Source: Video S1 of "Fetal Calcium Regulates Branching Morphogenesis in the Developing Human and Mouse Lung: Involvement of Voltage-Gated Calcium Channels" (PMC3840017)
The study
The authors examine which voltage-gated calcium channels are present in developing human and mouse lung, and use channel blockers on cultured mouse lungs to test whether they have a role in airway branching.

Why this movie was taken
To follow membrane potential in the epithelium lining the airways. A lung explant from an E12.5 C57BL/6 mouse was cultured for 48 h, then the voltage-sensitive dye DiSBAC2(3) was injected into the airway lumen to load the epithelium. Red is dye fluorescence; higher intensity is taken to indicate depolarisation, though tissue movement can also shift the signal in a fixed region. Single confocal view, 10x objective, explant held by a slice anchor, room temperature, bath with 1.0 mM CaCl2. One image every 6 s for 10 min; printed clock 0:01 to 10:00 m. After 5 min, bath KCl was raised from 5 to 50 mM (yellow label). No scale bar visible in the frames supplied.

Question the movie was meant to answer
Does epithelial dye fluorescence change over time, before and after KCl is raised, and how does any change relate to tissue movement?

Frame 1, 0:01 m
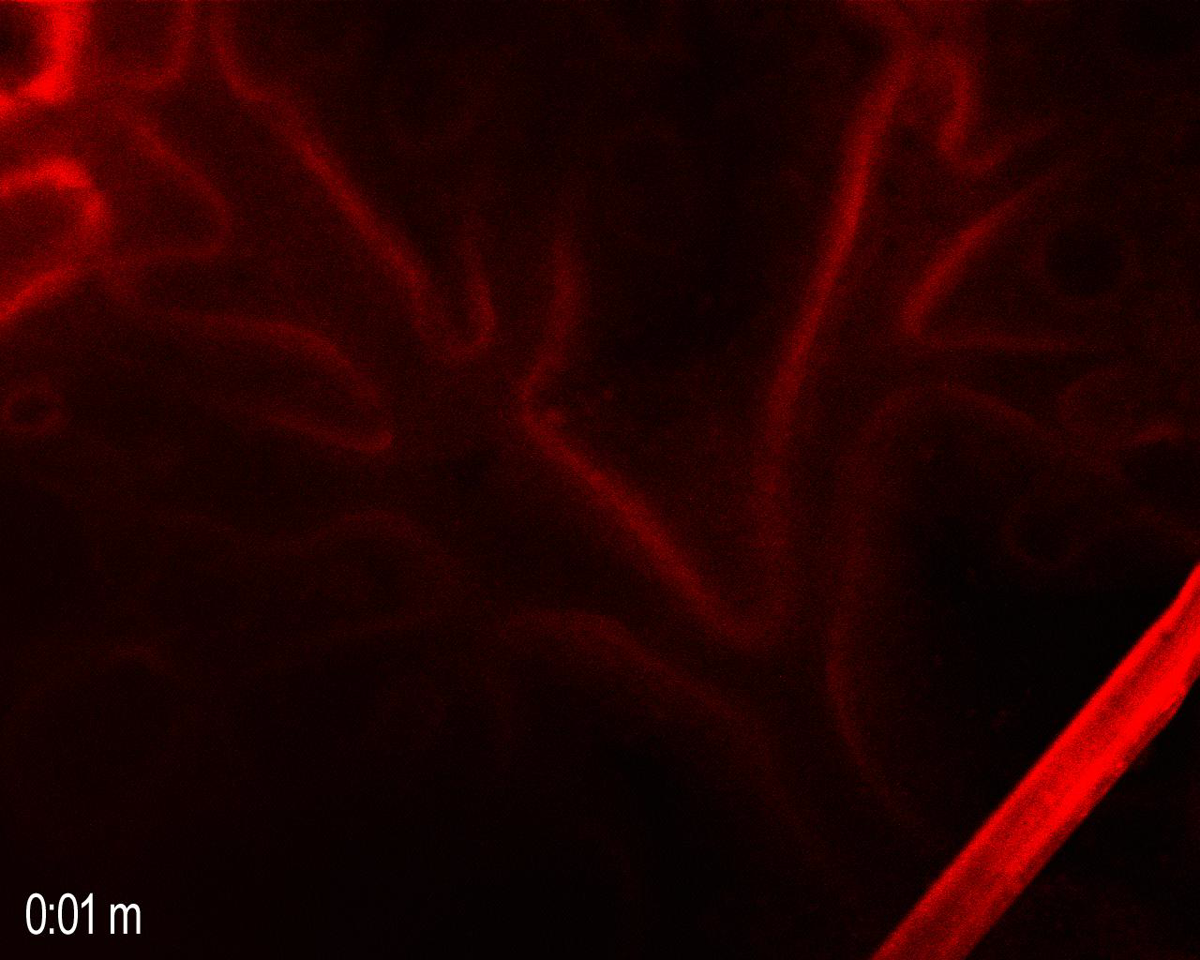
The explant is a branching airway tree: a continuous epithelium lines fluid-filled tubes and is wrapped in mesenchyme, some of which becomes airway smooth muscle. In fetal lungs generally, that muscle contracts spontaneously, squeezing fluid along the tubes and stretching the epithelium. DiSBAC2(3), loaded from the lumen, is an anionic dye that enters cells more as their interior becomes less negative, so depolarised epithelium should brighten, over seconds to minutes rather than instantly.

With 5 mM KCl outside, the outward potassium gradient helps keep cells negative. Raising it to 50 mM should shift the potassium equilibrium potential by nearly 60 mV, depolarising epithelium and muscle alike. Any voltage-gated calcium channels present could then open, and muscle calcium entry could drive contraction.

The lung is now in its baseline medium. The epithelium has taken up dye along curved, forking bands that trace airway walls and branch points, while the surrounding mesenchyme stays dark. Some airway walls are much brighter than others, but this probably reflects uneven loading and focal depth as much as voltage, so each wall must be compared with itself over time. The intense straight strand is probably the anchor, not tissue. One frame cannot reveal contraction or a voltage change.

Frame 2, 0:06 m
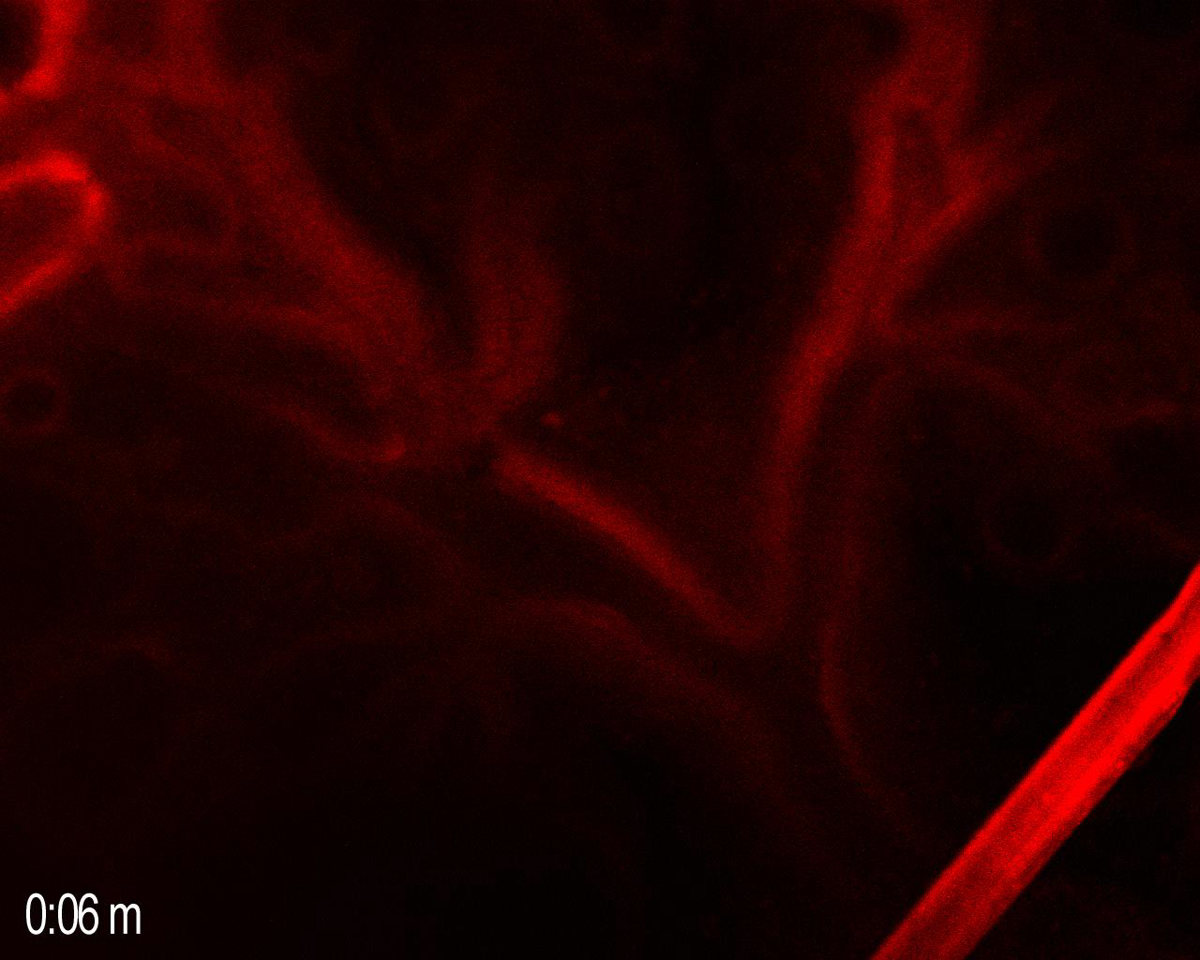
The airway wall is contracting spontaneously, still in baseline 5 mM KCl. Within about 5 s, the branches either side of the central mesenchyme narrow sharply: their facing epithelial walls draw together until the lumens are nearly closed, while the wider airway near the anchor stays open. The anchor does not move, so this is local constriction rather than drift of the explant. Growth is far too slow to do this; smooth muscle around the tubes is the likely driver, probably through calcium entry and release, though neither muscle nor calcium is labelled. The fork's tip is little displaced, so the trunk may already be past its strongest squeeze.

The small round bud at the left edge swells by about a third in radius, and its wall thins and dims; two round profiles on the right widen by only about 5%. Displaced fluid distending a closed end would do this, although a focal shift could contribute.

The constricted epithelium forms broader, softer bands without clearly brighter walls. Dye signal therefore rises where lumen used to be because walls moved in and thickened; this is not good evidence of epithelial depolarisation.

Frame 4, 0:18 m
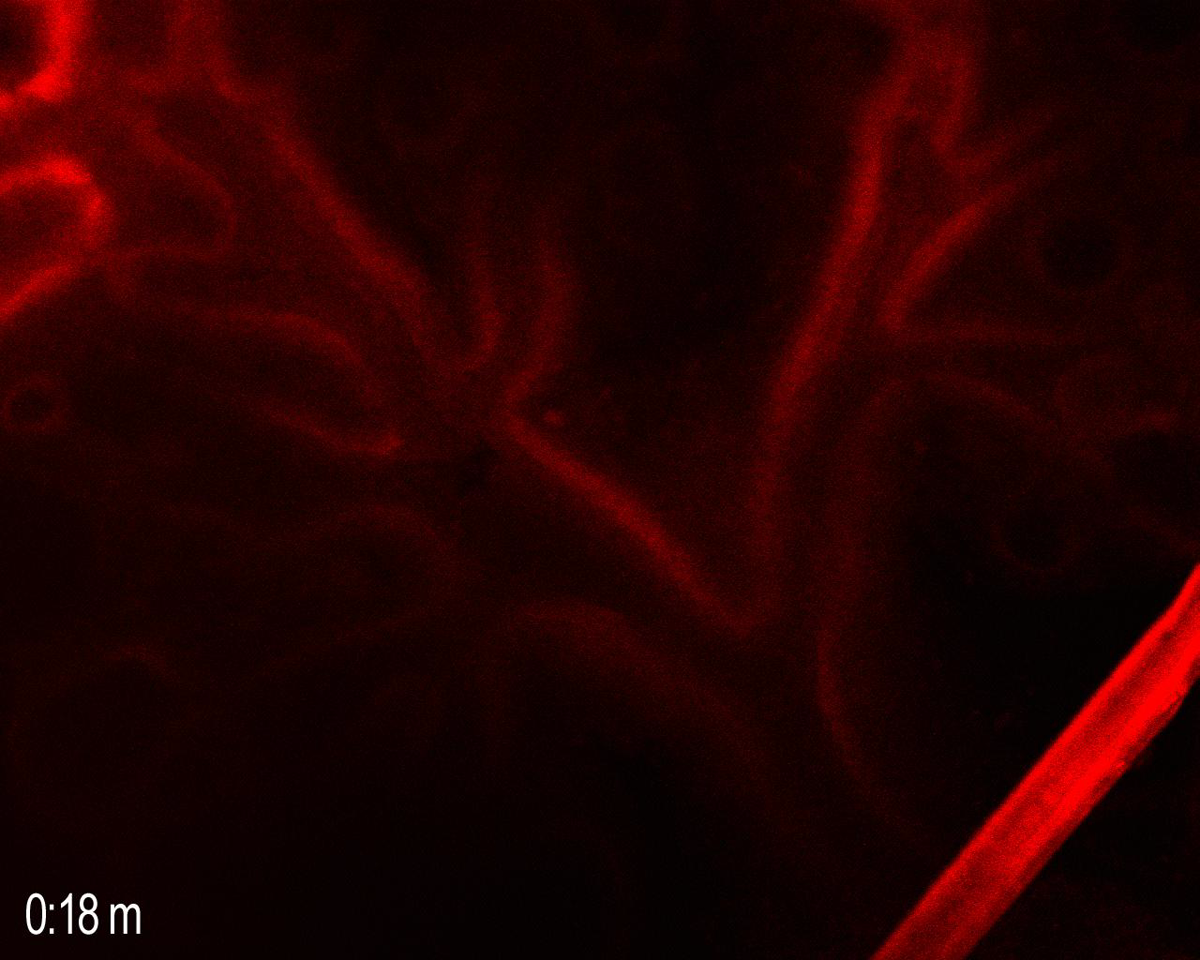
The airway wall is now relaxing, so the contraction was a brief twitch of the tubes rather than a lasting change. The lumens that had nearly closed reopen stepwise: facing epithelial walls start to part within about 6 s and are clearly separate by 12 s, in branches on both sides of the central mesenchyme. Reopening is slower than closure, as expected if smooth muscle shortens quickly, then relaxes as calcium is cleared and luminal fluid pressure and tissue elasticity push the walls back out. That mechanism is inferred, since neither muscle, calcium nor pressure is measured.

A round epithelial profile beside the right-hand branch shrinks slightly as the tubes refill, which supports fluid shuttling between contracted airways and buds, though focal shift remains possible.

The epithelium becomes thinner and sharper-edged without an obvious overall loss of brightness. DiSBAC2(3) signal falls where the lumen reopens because walls leave that spot; this need not mean repolarisation.

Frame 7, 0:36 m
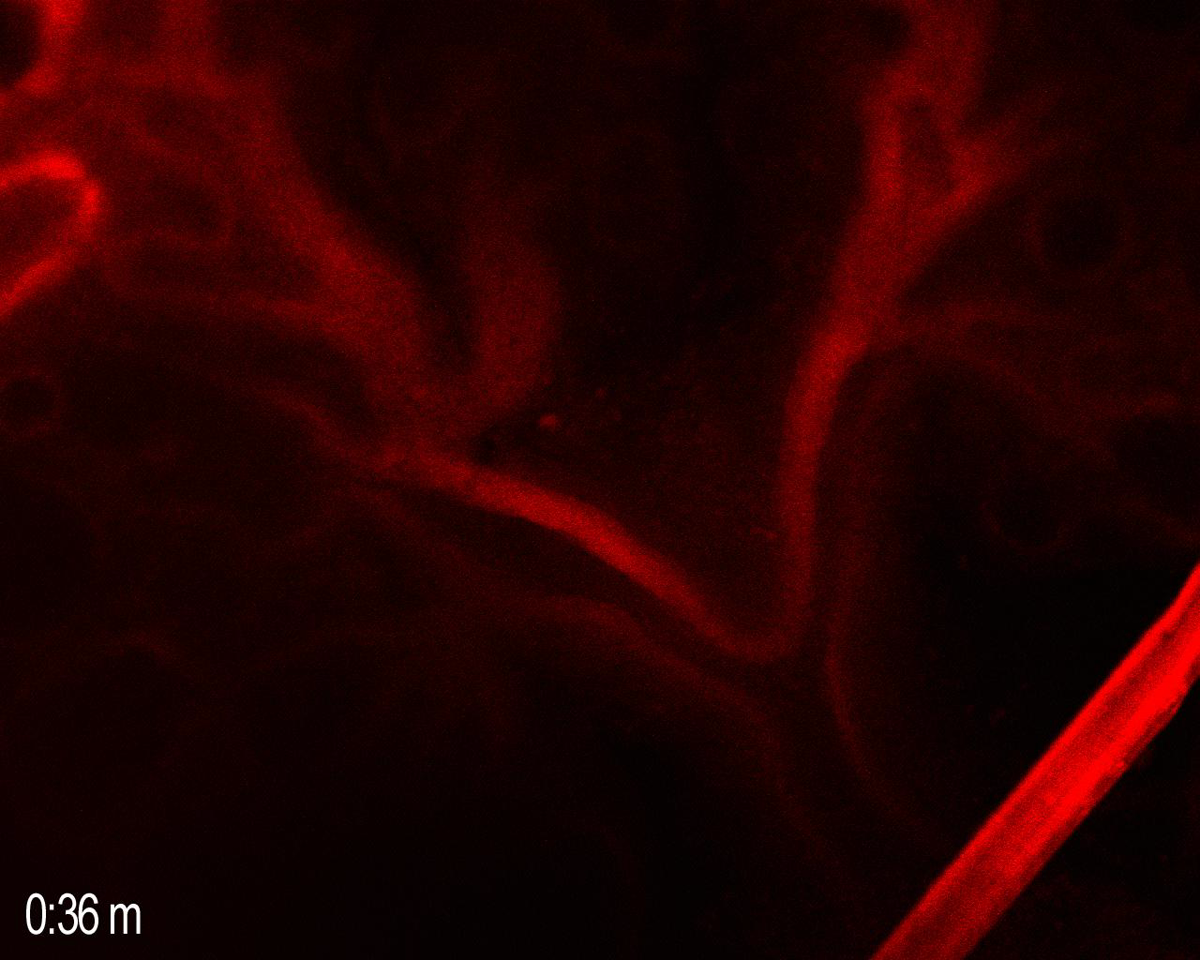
The airway contracts again, still in 5 mM KCl, so this is repeated spontaneous activity rather than a single twitch. The first closure came at about 0:06, so these two are roughly 30 s apart, though one interval does not establish a rhythm. The branches stay relaxed through 0:24, the airway near the fork narrows slightly by 0:30, then the side branches close within the next 6 s and the fork's tip is pulled toward the anchor. That order hints at contraction spreading outward from the trunk, as reported in other fetal lungs, where it is thought to start in proximal pacemaker muscle. Here 6 s sampling cannot prove a wave.

The epithelium bordering the central mesenchyme becomes broader and clearly brighter, unlike in my 0:06 reading. Crowded, thickened cells put more DiSBAC2(3) in the optical section, and the change is fast for slow dye uptake, so movement is the likelier explanation, but concurrent depolarisation cannot be excluded.

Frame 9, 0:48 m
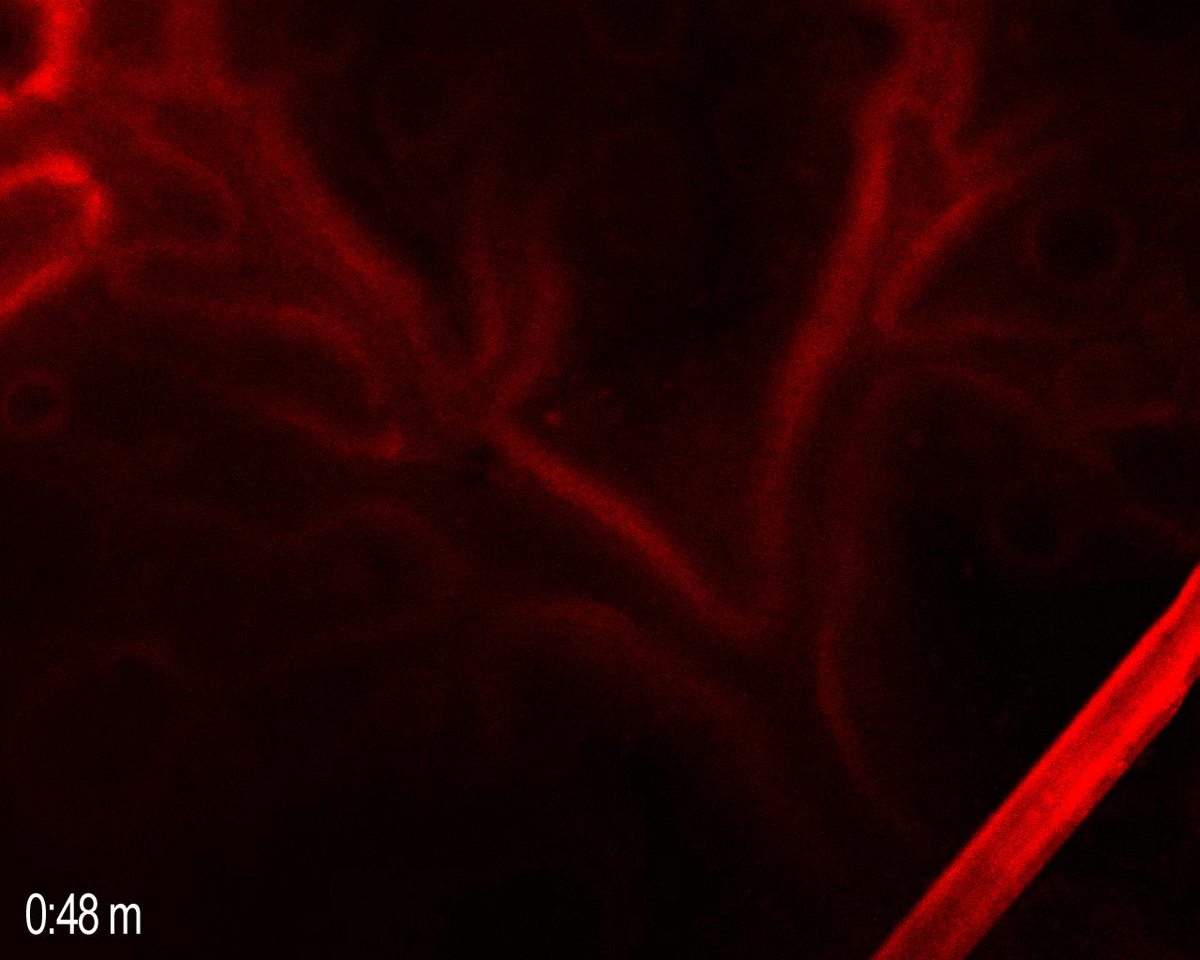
The airway muscle is probably letting go again: the second contraction ends as the first did, with closed branches reopening about 12 s after the closure was seen. Relaxation is also ordered. By 0:42 the main airway below the central mesenchyme has widened and the fork's tip has begun to recoil from the anchor, while the left side branches are still shut; by 0:48 their walls have separated, and the right-hand branch point has opened too. Regions that narrowed first reopen first, which fits a contraction travelling outward from the trunk, though luminal fluid pushed outward from a refilling trunk could also reopen the branches.

The epithelium bordering the central mesenchyme thins and dims as it recoils. DiSBAC2(3) signal thus rose and fell with wall shape, strengthening the movement explanation for the 0:36 brightening, although repolarisation on the same schedule cannot be excluded. The left bud, swollen at closure, loses about 15% of its radius by 0:48 and its wall brightens again, so fluid pushed into the bud is probably flowing back as the tubes reopen.

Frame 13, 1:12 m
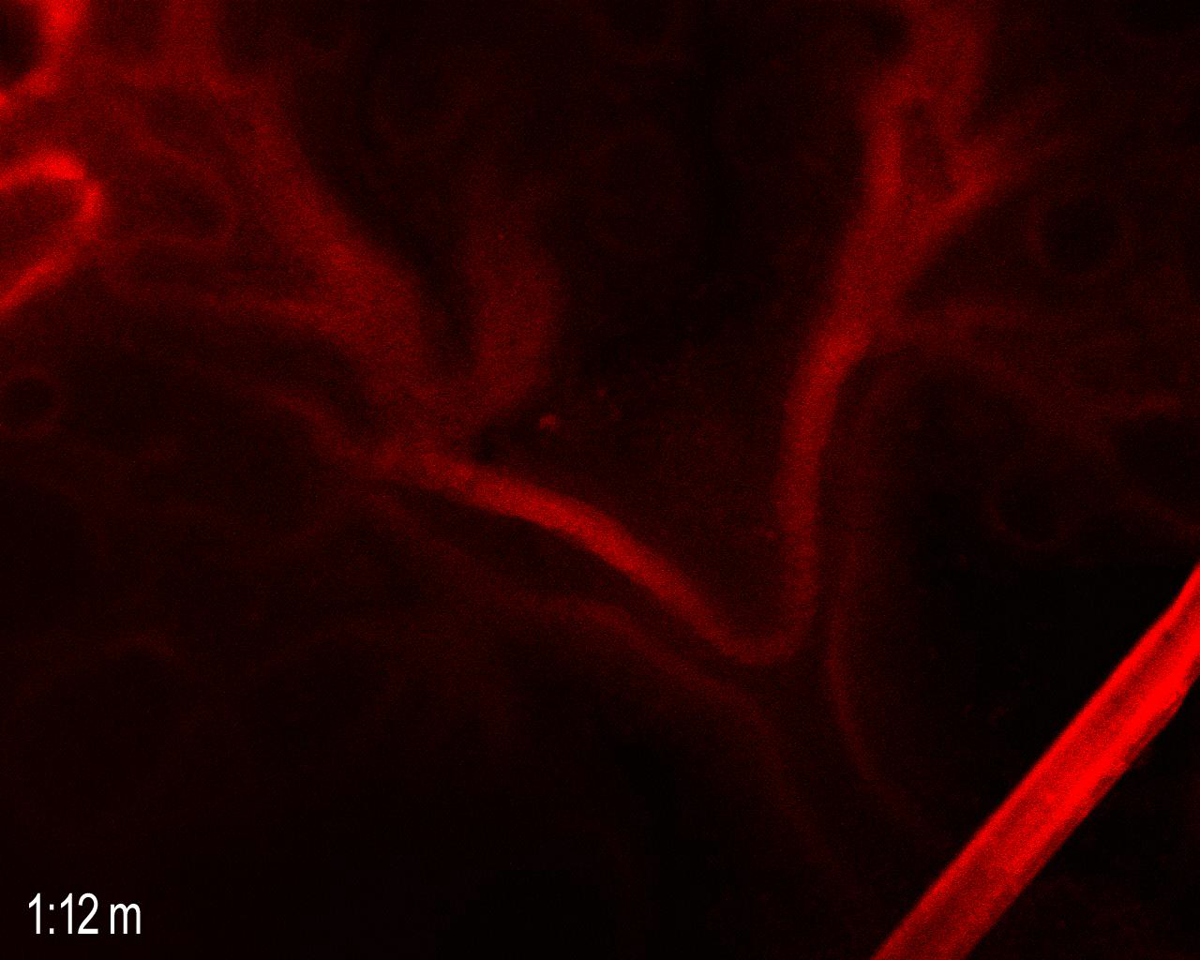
The airway fires a third spontaneous contraction after a quiet, open phase lasting to at least 1:06. Closures at about 0:06, 0:36 and 1:12 now suggest a rough rhythm of 30 to 36 s, a spread no larger than the 6 s sampling error. Fetal airway muscle is thought to set such rhythms through periodic calcium release and entry.

The main airway narrows and branches on both sides nearly close within one 6 s step, with no earlier narrowing near the fork. This cycle therefore neither supports nor excludes the outward spread suggested at 0:36. The fork's tip is pulled toward the anchor, while specks in the central mesenchyme barely move, so deformation is concentrated around the airways.

The epithelium shows no clear DiSBAC2(3) rise during the rest, so no slow epithelial depolarisation visibly precedes contraction. It then thickens and brightens abruptly with closure, again favouring movement, though faster voltage changes could be missed. The left bud does the opposite: its radius grows by more than a quarter while its wall thins and dims. Contracted tubes thicken and passive buds stretch, as if fluid were driven between them, and dye signal follows the wall in both.

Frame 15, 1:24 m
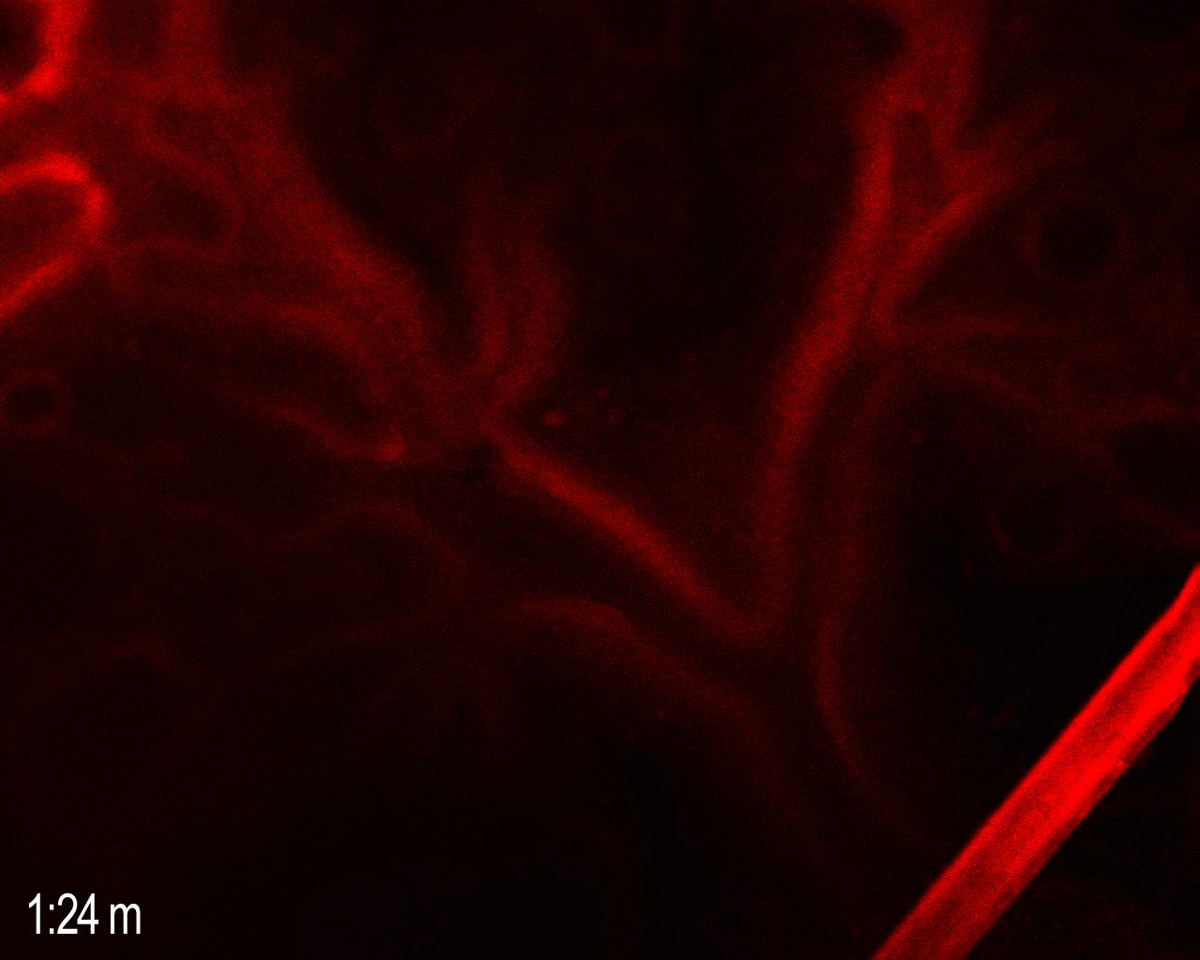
The airway muscle is probably relaxing from the third contraction, and the tubes reopen in the same order as after the second. By 1:18 the main airway below the central mesenchyme is already wider and the fork's tip has begun to recoil from the anchor, while the left side branches stay closed. By 1:24 a narrow lumen parts the walls of the left branch beside the central mesenchyme, and the right-hand branch point is splitting open. Trunk-first reopening in two consecutive cycles makes this order less likely to be chance. It still cannot separate earlier muscle relaxation in the trunk from fluid returning to the trunk and then pushing the branches apart.

The epithelium bordering the central mesenchyme thins and dims as it recoils, whereas the bright airway loop at the left edge hardly changes. DiSBAC2(3) signal therefore falls where the wall moves, not across the whole epithelium, which favours changing wall geometry, though local repolarisation remains possible. The left bud stays fully swollen at 1:18 and shrinks only at 1:24, as the branches part. Its fluid probably drains back once the tubes reopen, so this bud is unlikely to have supplied the trunk's earlier refilling.

